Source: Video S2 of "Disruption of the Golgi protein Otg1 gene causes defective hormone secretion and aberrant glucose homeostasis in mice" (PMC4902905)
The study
The authors examine mice with a piggyBac transposon insertion in Otg1, and use rat pituitary GH3 cells, a common model of growth hormone secretion, treated with small hairpin RNAs (shRNAs) against Otg1, to ask what the gene does in hormone secretion and intracellular transport.

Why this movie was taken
It is the knockdown half of a pair; the companion movie shows scramble shRNA control cells. GH3 cells were co-transfected with Otg1 shRNA-1 and VSVG-mEmerald, a fluorescent reporter that travels from the endoplasmic reticulum through the Golgi to the plasma membrane at 37 °C. Single panel, greyscale: bright signal is VSVG-mEmerald. Live spinning-disk confocal imaging, 48 h after transfection, one image every 0.5 s for 400 frames (printed clock 0.0 to 199.5 s). Scale bar 5 µm. Coloured lines are tracks added in analysis (MTrackJ) for ten randomly picked vesicles; they are not a fluorescent signal.

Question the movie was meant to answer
How do VSVG-mEmerald vesicles move over time in a cell treated with Otg1 shRNA?

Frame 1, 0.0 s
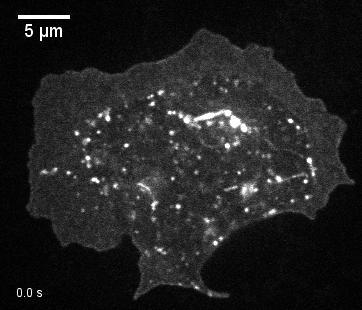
This GH3 cell, a rat pituitary line that secretes growth hormone, is moving a membrane cargo through its secretory pathway. VSVG-mEmerald is a transmembrane protein made in the endoplasmic reticulum, passed through the Golgi, and carried to the surface in vesicles and tubules that then fuse with the plasma membrane. From other cells we know that such carriers make their long runs on microtubules, pulled by kinesin and dynein, and pause or jiggle when detached or tethered. The cell received Otg1 shRNA 48 h earlier, so the movie asks how carriers move when Otg1 is presumably reduced; knockdown itself cannot be seen here.

The cargo is already well past the ER: there is no dominant reticular pattern, and many discrete puncta fill the central cytoplasm, with few in the broad, thin margins. A thick, intense bar with adjoining blobs is probably Golgi or a large post-Golgi compartment, and thinner rods and curved threads look like tubular carriers. The faint cell outline and even haze over the margins suggest that some VSVG has reached the plasma membrane. Some puncta could instead be endosomes holding retrieved VSVG. One frame cannot tell moving carriers from stalled ones, and judging the effect of Otg1 needs the scramble control.

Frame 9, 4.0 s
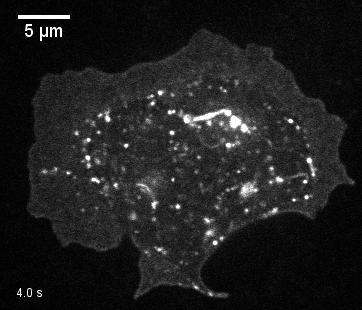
The secretory pathway is mixed over these 4 s: most bright carriers stay put while a few thin tubules are remodelled. The puncta lining the central cytoplasm keep nearly the same positions, shifting by little more than their own width, which suggests tethering, docking or pausing between runs. The large Golgi-like bar and its blobs also hold their shape.

The clearest activity is beside the diffuse cluster in the lower cytoplasm. A short, solid rod there becomes a longer, fainter, beaded string, its far end advancing roughly 1 µm and bending away from the cluster. A microtubule motor is probably drawing the membrane out. The beading could mean constriction before fission, or several carriers following one track; no separation is clear yet. By contrast, a faint thread about 6 µm long, running with one kink from below the Golgi-like blobs to the rod near the cell margin, keeps its course. It is probably a thin tubule lying along a stable track, though a row of dim carriers would look alike.

Motor-driven transport therefore probably persists in this cell, but whether so many stationary carriers reflect Otg1 loss cannot be judged here.

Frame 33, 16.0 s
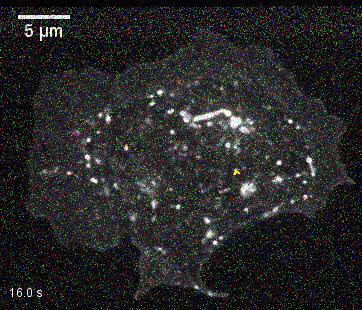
The cell keeps remodelling its carriers locally, but none is clearly delivered over a long distance in these 12 s. The beaded string beside the diffuse cluster straightens and thins by about 10 s, then shortens; only a short piece lying apart from the cluster is clear at the end. Retraction, fission or loss of focus could explain this, and heavy grain in the last frame may hide a thin connection. The neighbouring bright cluster keeps a thin, beaded thread toward the margin, so its membrane stays drawn out rather than breaking into free vesicles.

A punctum above that cluster brightens and moves outward in one direction by nearly 1 µm, at roughly 0.1 µm/s, until about 12 s, then holds still, as a carrier might after intermittent motor pulling. The first tracked vesicle doubles back within under 1 µm, and two newer tracks are also compact, suggesting tethering or brief, opposing pulls. The Golgi-like bar persists, though its left end becomes a doublet, through budding or an arriving carrier.

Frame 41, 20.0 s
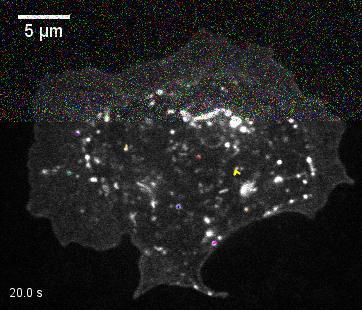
Over these 4 s the cell holds nearly all its carriers in place, and those that move take only short steps. The newly marked vesicles have tracks no bigger than the vesicles themselves, and the longest-followed one is still confined to well under 1 µm. This fits tethering, docking or pauses between motor pulls. Of two puncta near the cell margin, one closes on its neighbour by about 0.2 to 0.3 µm, mostly in the last second, probably a brief motor pull or slack in a tether. The Golgi-like bar bows slightly, as a flexible tubule would, without clearly releasing a carrier.

The short rod beside the diffuse cluster now stands apart with no visible link, which favours fission or retraction over a hidden bridge. By contrast, faint signal still joins the neighbouring cluster to puncta toward the margin. Faint puncta revealed where the video grain cleared are not new cargo.

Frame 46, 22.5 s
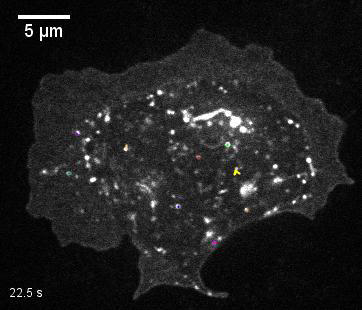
Most carriers stay parked over these 2.5 s, but the cell sends at least one back the way it came. The bright punctum that had crept outward between the Golgi-like mass and the peripheral cluster leaves its resting place at about 20.5 s and travels 0.5 to 0.6 µm toward the cluster, roughly retracing its outward path in small, uneven increments, the largest between 21.5 and 22.0 s. The average is roughly 0.2 to 0.3 µm/s, slow beside Rab6 secretory vesicles in HeLa cells, whose runs average 1.2 to 1.7 µm/s [PMC7710357]. Opposing motors taking turns on one track would explain the reversal, though recoil of a shared tether remains possible.

The cluster itself still reaches toward the marginal puncta through a faint thread that persists throughout. A punctum along the concave edge of the cell edges about 0.3 µm toward its neighbour without merging. The newly tracked vesicle below the Golgi-like bar barely moves in its first second, consistent with tethering or a pause, and the bar shows no clear release.

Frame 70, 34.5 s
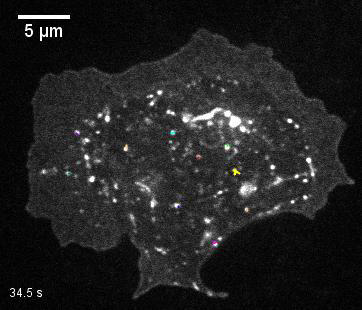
Over these 12 s the cell draws membrane out of several parked compartments while most carriers stay put. The peripheral cluster changes from a compact body into a tapered streak within about 4 s, then keeps its thread to the marginal puncta and gains a tail on the inner side. Along the concave edge, a bright patch likewise spreads into a streak running beside the margin. The short rod near the diffuse cluster grows a faint tail of 1 to 2 µm pointing away from it, clear by about 28 s. Kinesin or dynein pulling on anchored membrane would explain this stretching, although carriers lining up on a shared track or tilting into focus could look similar. No piece is seen to detach and run.

The punctum that stepped toward the peripheral cluster moves only about 0.2 to 0.3 µm more and then stalls, so its motion was not the start of a long run. Tracked vesicles remain confined. The doublet at the Golgi-like bar's end becomes one rounder blob, through merger or reorientation.

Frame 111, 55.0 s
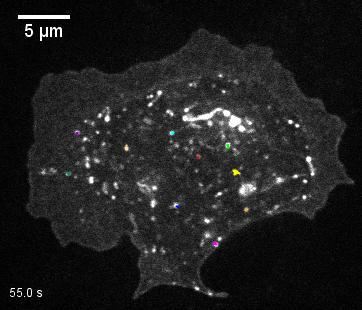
Over these 20 s the cell appears to cut small pieces from membrane it had drawn out, while tracked vesicles remain confined within a few tenths of a micrometre. The streak along the concave edge breaks at about 36 s; the parent patch stays put, and the separated punctum creeps on along the margin, nearly 1 µm in all and dimming by the end. The short rod beside the diffuse cluster likewise loses its tail as a punctum parts from its end and parks roughly 1 µm away by about 38 s. Pulling on anchored membrane until it gives way would produce both, though a link too thin to see could remain. Near the neck of the lower extension, another streak gives way to separate puncta at about 50 s.

From about 45 s, a punctum separates from the Golgi-like bar's end and moves under 1 µm, still close by. My earlier merger reading now looks less likely than reorientation of adjoining membranes; true budding is unproven.

The punctum that had stepped toward the peripheral cluster dims at 41 to 42 s, brightens at 43 s and is gone by about 45 s. That flicker favours drifting out of focus over fusion, and no spreading signal marks exocytosis. The freed pieces move slowly or stop, without evident long-range delivery.

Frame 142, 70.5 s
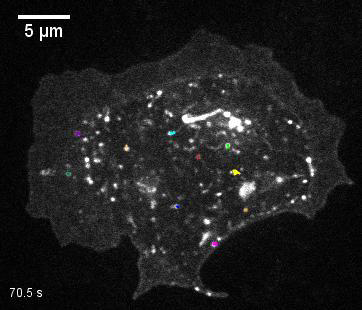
The cell keeps rearranging carriers locally over these 15.5 s, still with no evident long-range delivery. A thin thread of roughly 1 to 1.5 µm appears between the short rod and the diffuse cluster by 63 s, fades by 68 s and is gone at the end. A motor may have drawn membrane across the gap before it recoiled, or a faint link came briefly into focus. My earlier lean toward fission there is therefore less secure.

The Golgi-like bar straightens and its inner end thickens into a round blob, while the nearby punctum is bright at 60 s and dims from 63 s. The punctum may have rejoined the bar, or the end may have curled; either argues against a carrier budding away. Along the concave edge, the patch gives way to puncta spaced along the margin, consistent with breakup or carriers sharing a track.

Tracked vesicles stay confined, one shuttling only a few tenths of a micrometre, as expected for tethering or brief, opposing pulls.

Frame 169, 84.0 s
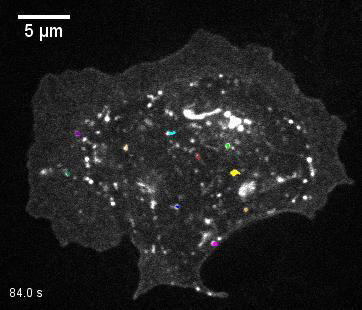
The Golgi-like compartment bends at one end and begins to come apart at the other over these 13.5 s, again without clear delivery to the surface. Its inner end hooks upward from about 73 to 75 s and is clearly curled at the end, while its middle sags. This slow bend of roughly half a micrometre supports my earlier curling explanation over return of a separate carrier. The outer end, which had adjoined a round bright blob, thins from about 76 s and shows a dark gap by 84 s. Fission under tension from the bending could explain this, although the contact may have been only apposition, or a thin neck may persist unseen. The bar stays in one piece and nothing travels away from the break.

The peripheral cluster becomes a thicker streak pointing toward the margin as the thin thread beyond it becomes harder to follow. Membrane may be moving into the thread, or its far part may be retracting or leaving focus.

Tracked vesicles make only submicrometre excursions, so tethering or brief, opposing pulls still fit.

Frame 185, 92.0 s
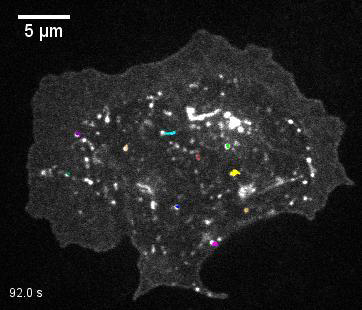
The cell now moves one tracked carrier steadily in a single direction, an exception to the confinement of the others. The vesicle inward of and below the Golgi-like bar travels roughly 0.5 µm in 8 s away from the Golgi-like mass. Its track now spans just over 1 µm. Motor pulling interrupted by pauses is likely, but the average of about 0.06 µm/s is far below the sustained runs reported in other cells.

The peripheral cluster's compact body dims and narrows, and by 92 s a thin, nearly straight line of 4 to 5 µm runs from beside the mottled compartment, through it, toward the marginal puncta. Its membrane has probably been drawn out along a microtubule, though a focus shift could contribute. The outer thread I found hard to follow at 84 s is clear again, so retraction looks unlikely.

The Golgi-like bar's curl sharpens into an angular hook, as continued local pulling would produce. Its outer end stays apart from the round blob, with a gap near background level from about 86 s, which strengthens a real separation over a passing change of focus.

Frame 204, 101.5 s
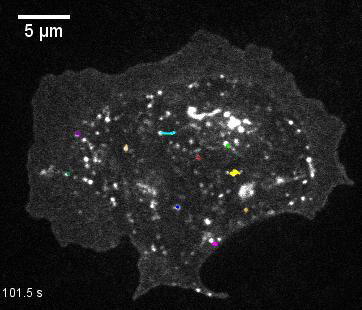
The cell gathers back membrane it had drawn out and stalls the carrier that had been moving steadily. That tracked vesicle advances only another 0.2 µm or so, nearly all before 97 s, then holds still, as expected if motors detach or the carrier is tethered. The one below the Golgi-like blobs shifts about 0.3 µm toward them by 97 s and also stops.

The long line through the peripheral cluster loses its inner stretch toward the mottled compartment, and by 101.5 s a compact bright body sits at the cluster again, with a faint thread still toward the margin. This probably reflects recoil or redistribution along the tubule, though focus may contribute.

The Golgi-like bar extends a short spur at its bend from about 95 s; the spur is gone by 101.5 s and the hook is rounded, suggesting a brief pull without release of a carrier. Nearby, a short rod resolves into two puncta under 1 µm apart, consistent with fission or with two adjoining carriers separating.

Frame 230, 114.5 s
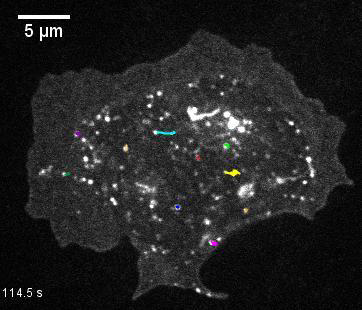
The cell again pulls at one point on the Golgi-like compartment while several carriers take short steps. The bar puts out a spur from its bend by 106 s, carries it to roughly half a micrometre by 108 to 111 s, then loses it by about 113 s, leaving an angular hook. A spur at about the same place as the one at 95 s suggests a persistent contact with a microtubule or motor cluster. Membrane tension probably draws the spur back before fission; no carrier is seen to leave.

The vesicle that had stalled inward of and below the bar restarts in its earlier direction, gaining about 0.4 µm, mostly after 108 s. Its halt was therefore a pause, consistent with motors re-engaging on the same track. Near the opposite margin, another tracked vesicle steps about 0.2 µm outward at 107 to 108 s and rests again, and the one beside the mottled compartment creeps about 0.3 µm inward. The short rod there, parked since about 20 s, also sets off from about 108 s, covering roughly 0.5 µm away from the compartment. None is clearly delivered to the surface.

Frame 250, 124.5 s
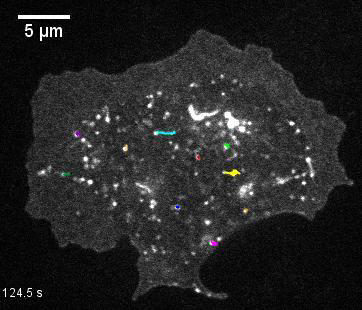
The cell folds membrane back along the Golgi-like compartment, pauses the carrier that had restarted and moves another onward. A round knob inside the hook's upright arm settles toward the bend by 118 s, leaves a small gap near 119.5 s, and is indistinguishable from the bar by 124.5 s, when the hook is a smooth curve. Membrane is probably flowing back into a continuous tubule, although an adjoining carrier could have fused or the fold simply turned. No carrier is seen to leave. The round blob that parted from the bar now presses against the larger bright mass.

The restarted vesicle holds still, and the one near the opposite margin adds only about 0.2 µm. This supports stop-and-go transport. The short rod that had been parked beside the mottled compartment keeps going, now a punctum creeping about 1.1 µm inward over the 10 s. It leaves in the direction in which the beaded string was first drawn, which suggests a track used more than once; intermittent motor pulling would explain the average of 0.1 µm/s. The peripheral cluster stretches into a more beaded line toward the marginal puncta, but nothing is clearly delivered to the surface.

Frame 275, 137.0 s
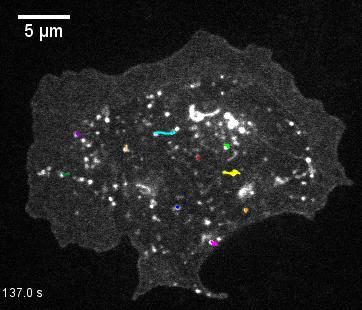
The cell keeps its tracked carriers paused while it folds one parked compartment and slackens another. The restarted vesicle inward of and below the Golgi-like bar stays at the far end of its path, adding at most about 0.2 µm. At 137 s a different bright punctum appears near that path's starting point, absent 2 to 3 s earlier. It may be a fast carrier arriving between images or one rising into focus, so it is not evidence that the tracked vesicle ran back. The rod-derived punctum slows and fades by about 136 s, through loss of focus or departure.

The peripheral cluster holds its beaded line until about 131 s, then draws more of its membrane into a patch. Its thread to the marginal rod dims, most at about 134 s, but stays above background. Motors letting go would allow such slackening without fission. The Golgi-like bar's bend rounds into a knob with a dim center at times, suggesting a small loop folding on itself; nothing leaves it.

The long kinked thread from below the Golgi-like blobs to the marginal rod still follows its opening course, consistent with a stable tubule or track.

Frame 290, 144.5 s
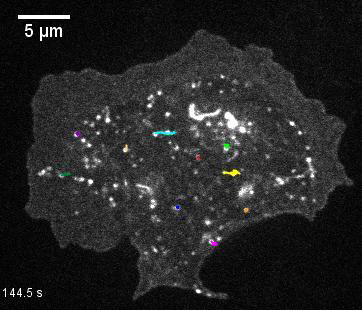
The cell sends a second carrier along the route taken earlier by its most mobile tracked vesicle. The punctum that appeared near the start of that path steps about 0.6 µm along it toward the vesicle, mostly between 139.5 and 141 s, then slows. The tracked vesicle stays parked at the far end. Two carriers using one path in the same direction supports a shared microtubule with intermittent motor pulling, though the filament is not visible.

The peripheral cluster stays joined to the marginal rod, and the thread between them brightens and is nearly straight by 144.5 s, as renewed tension along the tubule would produce.

The Golgi-like bar opens the small loop at its bend and becomes an L-shaped hook. That gradual unfolding fits one flexible compartment bending under local pulls, and it releases no visible carrier. Other tracked vesicles barely move.

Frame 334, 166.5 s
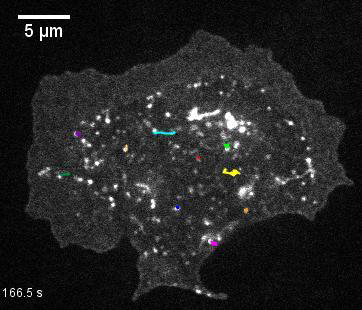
The cell reverses one carrier and moves another steadily along its concave edge, again without visible delivery to the surface. The second carrier on the shared path drifts back roughly 0.4 µm by about 155 s, then the rest of the way to its start by about 160 s, dimming as it goes, while the tracked vesicle stays parked at the far end. This weakens my one-way shared-track reading: opposing motors could reverse it, though confined diffusion remains possible. A faint punctum at the concave edge, distinct from about 149 s, travels more than 1 µm along the margin at about 0.1 µm/s without evident reversal, in the direction taken by the piece freed there earlier. A slow motor or a moving tether could carry it.

The Golgi-like bar draws in its upright arm from about 155 s and ends as a thick wedge, consistent with one flexible membrane folding back. Below the Golgi-like blobs, a curved thread gathers into a bright body by about 157 s but keeps a faint tail. Meanwhile a new thread of 1 to 2 µm emerges at the neck of the lower extension. Stretching by motors therefore probably continues, even though most tracked vesicles barely move.

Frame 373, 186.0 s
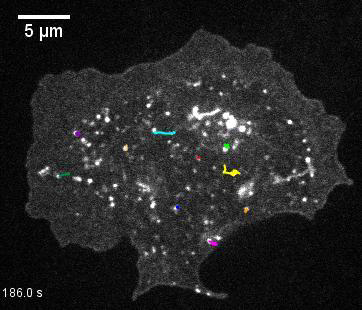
The cell now gives two carriers directed movement while most stay parked. The faint punctum travelling along the concave edge keeps its direction past the tracked vesicle there and into the cell interior, covering about 2.3 µm in 19.5 s, roughly 0.12 µm/s. So long an advance argues against a tether, but its speed is far below the 1.2 to 1.7 µm/s of Rab6 carriers in HeLa cells [PMC7710357]. The tracked vesicle between the Golgi-like mass and the mottled compartment creeps roughly 0.4 µm toward the mass, then from about 183 s turns inward and covers about 0.9 µm by 186 s, near 0.25 µm/s. A switch of microtubule or motor would explain the turn; its drawn track has not yet caught up.

The Golgi-like bar's wedge regrows an upright knob by about 176 s and is a clear L by 179.5 s. This return of the hook supports one flexible membrane repeatedly pulled at the same bend, and no carrier is seen to leave. The adjoining bright mass resolves into two touching lobes by 183 s, the arrangement seen before about 120 s, so no new fission is implied.

The peripheral cluster straightens into a tapered streak joined to the marginal rod. The thread at the lower neck fades, through recoil or loss of focus.

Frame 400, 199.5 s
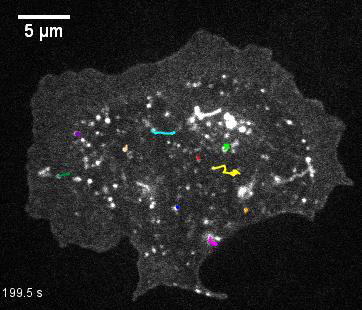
The cell ends one carrier's run and parks it again. The vesicle that turned inward from beside the Golgi-like mass completes about 1.1 µm by 187 s, then holds still to the end. The track's sudden extension only catches up with a vesicle already running for some 4 s at about 0.25 µm/s, so this is one carrier on a brief, probably motor-driven run followed by a pause. The faint punctum from the concave edge continues inward by about another micrometre to about 196 s, the longest directed movement in the cell.

The mottled compartment's spur thins into a tail of roughly 1 µm, and the tracked vesicle at the concave edge is logged a few tenths of a micrometre away in the last 2.5 s. The Golgi-like bar keeps its L shape, with a rounded blob lying against its bend by about 193 s, either budding or arriving. The peripheral cluster gathers a brighter knob at its inner end but remains joined to the marginal rod.

Over 200 s, membrane is still pulled and some carriers step or creep, so motor activity probably persists, but most tracked vesicles stay confined and none is clearly delivered. Attributing this to Otg1 loss requires more than one cell per condition.

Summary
This GH3 cell holds VSVG-mEmerald in a large Golgi-like compartment, in scattered puncta and in thin tubules, with faint signal at the cell outline. In other cells, microtubule motors carry such membranes to the surface. Here most puncta stayed parked from 0 to 199.5 s while the cell repeatedly stretched and released local membrane. The peripheral cluster drew out into a line of 4 to 5 µm by 92 s, regathered by 101.5 s, and stayed linked, at times only faintly, to a rod near the margin. The Golgi-like bar parted from an adjoining round blob between about 76 and 86 s, bent into a hook by 84 to 92 s, put out brief spurs near 95 and 108 s, folded into a wedge by 166.5 s and regrew its arm by 179.5 s. Small pieces separated from the short rod and from a concave-edge patch near 36 s. Directed movement was rare and slow: one punctum crept over 4 µm along the concave edge and inward between about 150 and 196 s, at about 0.1 µm/s. Motor pulling probably persists, but I saw no fast long run and no clear delivery to the surface.

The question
In this shRNA-1 cell, vesicles mostly jiggle in place, with occasional slow, stop-and-go steps. At 199.5 s, six of the ten tracks span only about 0.7 µm or less and two about 1 µm. The other two span roughly 2 to 2.5 µm; the longer includes a real run of about 1.1 µm at 0.25 µm/s from about 183 s, which its drawn track records late. In the companion scramble cell, at least five of ten tracks span about 2.4 to 4.9 µm, and detected puncta typically shift 0.16 µm in 5 s against 0.07 µm here. Puncta are denser in that cell, so some of this gap may come from linking neighbouring puncta. The movie answers clearly how the tracked vesicles move here, within one focal plane. The pair fits reduced mobility after Otg1 shRNA, but one cell each, chosen tracks and unmeasured knockdown cannot show that Otg1 loss is the cause.

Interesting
1. The Golgi-like bar parts from its neighbouring blob, then bends repeatedly near one site without visibly sending a carrier away (84, 92, 137, 199.5 s). In HeLa cells, fission sites release about twelve Rab6 carriers per minute per Golgi, and blocking KIF20A leaves long Golgi-connected tubules [PMC5665954]. Fission could be scarce here, or the compartment may not be Golgi. I am confident of the gap and bending, unsure of the cause. Test with Golgi and microtubule markers, nocodazole, and fission counts in control and rescued cells.

2. A rod near the margin remains the meeting point of two long-lived threads, one from the peripheral cluster and one, about 6 µm long, from below the Golgi-like blobs. They could be stable tubules, endosomal or post-Golgi, or carriers lining stable microtubules. Persistence is fairly certain, identity is not. Test with Rab11, Rab6 and transferrin labelling, and by bleaching one thread to see whether cargo flows through.

3. At least two puncta creep the same way along the concave edge, one freed from a patch at about 36 s and a fainter one after about 150 s, at roughly 0.05 to 0.1 µm/s. That is more than ten times slower than the 1.2 to 1.7 µm/s of Rab6 vesicles in HeLa cells [PMC7710357], so they may ride a slow motor, a growing filament end or flowing cortex. I am confident of the movement, unsure of the driver. Test with labelled microtubules and actin, nocodazole and latrunculin, and the same measurement in control cells.

